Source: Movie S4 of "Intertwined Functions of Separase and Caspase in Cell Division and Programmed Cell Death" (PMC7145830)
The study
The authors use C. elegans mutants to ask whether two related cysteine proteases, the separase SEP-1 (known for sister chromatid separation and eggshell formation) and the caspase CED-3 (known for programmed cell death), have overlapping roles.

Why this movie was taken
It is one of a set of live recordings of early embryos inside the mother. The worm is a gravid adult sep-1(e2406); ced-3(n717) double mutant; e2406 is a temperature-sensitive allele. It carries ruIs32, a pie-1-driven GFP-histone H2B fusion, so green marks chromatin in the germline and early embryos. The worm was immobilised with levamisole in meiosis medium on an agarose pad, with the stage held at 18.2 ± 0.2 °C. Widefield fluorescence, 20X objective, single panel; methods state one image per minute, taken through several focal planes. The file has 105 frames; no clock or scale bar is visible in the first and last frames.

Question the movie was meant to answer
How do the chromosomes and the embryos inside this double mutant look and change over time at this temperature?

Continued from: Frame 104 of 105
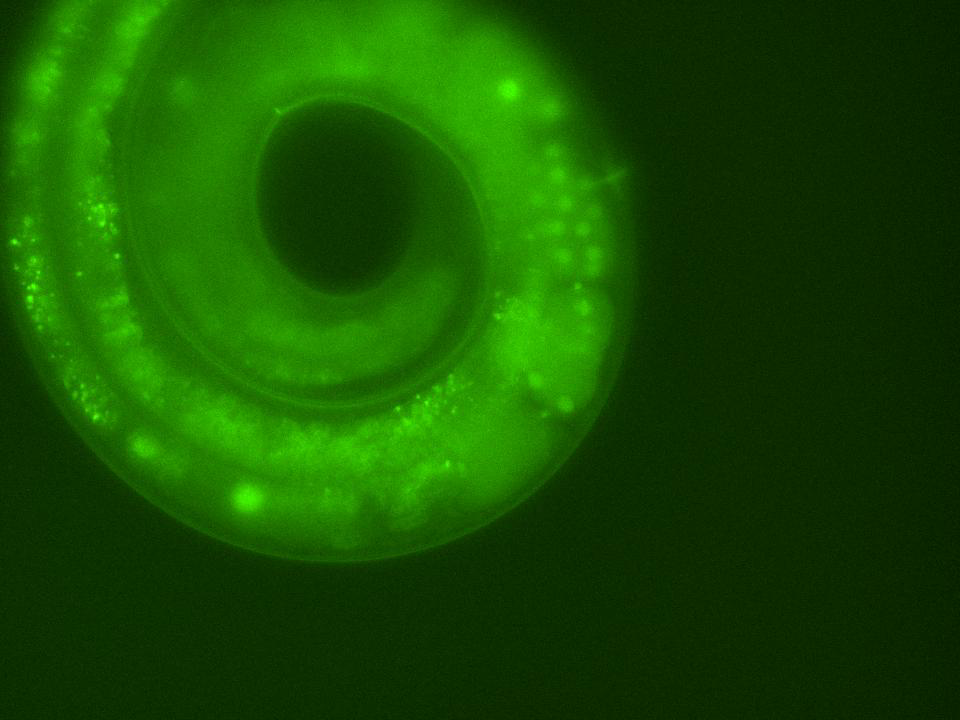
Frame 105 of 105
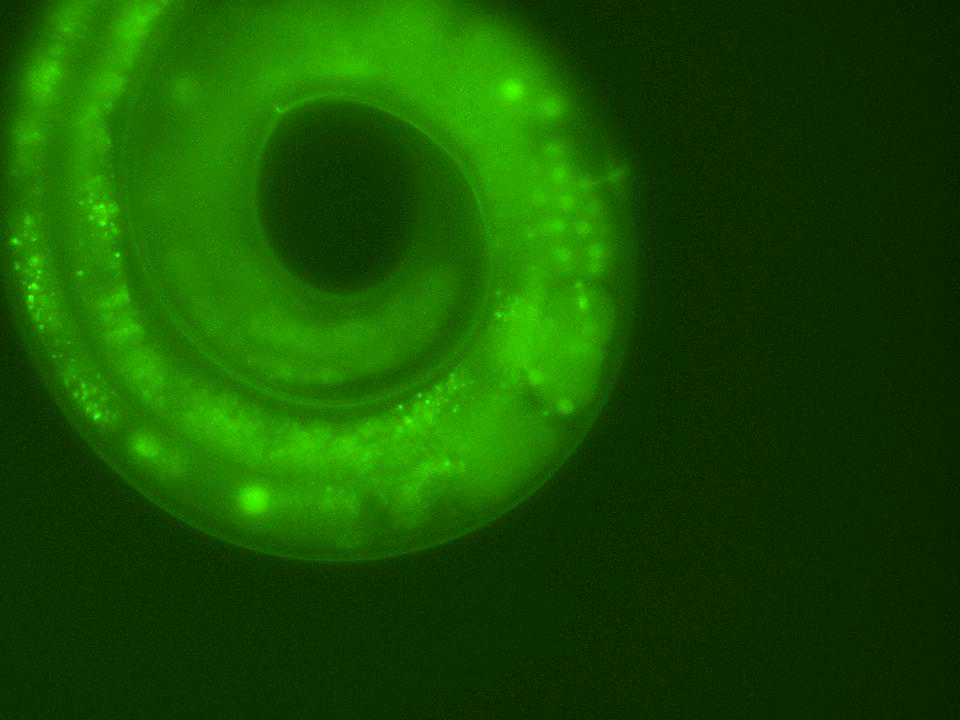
P2 of the younger embryo is condensing its chromosomes for mitosis. At the boundary with the older embryo lie two bright bodies. The smaller, outer one is a polar body of the older embryo. The larger, just inside the younger embryo, is P2's chromatin, now a compact, elongated mass where a round nucleus stood three minutes ago. No P2 anaphase is visible yet. Beside this embryo's own polar bodies, both AB-side daughter nuclei stay round, bright and apart with no visible bridge, so their division is finished while P2's begins.

The next oocyte keeps a round, intact nucleus, so maturation has not begun. The newly ovulated cell still shows two separate meiotic chromatin dots.

Overall, meiotic segregation, pronuclear meeting and repeated asynchronous mitoses proceed in this double mutant at about 18 °C. That fits e2406, which elsewhere spares chromosome segregation but impairs cortical granule exocytosis (PMC5919728). Segregation is thus the less sensitive test. Polar bodies and furrow-like notches suggest that membrane events also succeed, but histone alone cannot establish eggshell integrity or later viability, nor, without controls, subtle delays.

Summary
In this mother, oocytes mature, are ovulated and cleave as they move toward the vulva, while GFP-H2B follows their chromatin (about one minute per frame). The older embryo starts with two nuclei. AB parts its chromatids at about 7 min and P1 at 10. Four nuclei return by about 20 min, AB descendants keep cycling ahead of P2, one cell shows a clear anaphase at 53 min, and roughly ten small nuclei are visible by 91.

The younger embryo finishes meiosis with anaphase II at 31–34 min. Pronuclei grow from 35, meet at 46, form a plate at 52–53 and separate sisters at 55, and a cleft appears between the daughters from 58–60. AB and then P1 divide at 76 and 79 min. In the next round AB-side chromatin parts at 96–97, the probable EMS at about 102, and P2 condenses last.

Upstream, the leading oocyte's nucleus breaks down at 69–73 min. The oocyte enters the probable spermatheca at 78, reaches the uterus at 85 and shows anaphase I at 98. A third embryo beyond the vulva also brings pronuclei together and divides.

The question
The movie answers largely for chromosomes. In this double mutant at about 18 °C, they part in both meiotic divisions (frames 99–102 and 32–35, in different embryos) and repeatedly in mitosis. No arrest or obvious bridge appears, so e2406 separase retains enough activity here despite reduced CED-3 function. Timing also looks near normal: pronuclear meeting to first anaphase takes about 9 minutes, against 8–9 in the companion recordings of each single mutant, and P1 trails AB by 3 minutes.

e2406 elsewhere mainly impairs cortical granule exocytosis and spares segregation (PMC5919728), so eggshell and cytokinesis matter more here. Two polar bodies and furrow-like notches suggest that these membrane events work, but membranes and eggshell are unlabelled. The same genotype filmed at 19.5 °C contains a misshapen embryo with a large, persistent chromatin mass, which nothing here resembles. Thin bridges, small aneuploidies and hatching are not tested.

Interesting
1. Ovulation may be slow. The younger embryo was already in the uterus at frame 1, yet this arm's next ovulation came at 78 min and no other followed by 104. Oocyte maturation recurs about every 30 min in the companion sep-1 recording and every 40–55 min in the ced-3 one, and wild-type worms ovulate about every 25–30 min (PMC10760073). The long interval is well supported; its cause is uncertain (temperature, mounting, few sperm or genotype). Compare matched worms at 18.2 °C, with sperm counts.

2. Two polar bodies persist at the younger embryo's anterior end after a visible anaphase II. In other embryos extrusion fails without a chitin eggshell (PMC1635065), so an early shell probably formed. Moderate confidence. A permeability dye and a cortical granule marker would test whether the inner barrier is also sound.

3. The large nuclei beyond the vulva belong to a third, younger embryo, probably from the other gonad arm. Its paired pronuclei (frames 42–50), two nuclei (66 onward) and further division (82–92) make polyploidy after failed division unlikely. Membrane labelling would confirm the cell number.

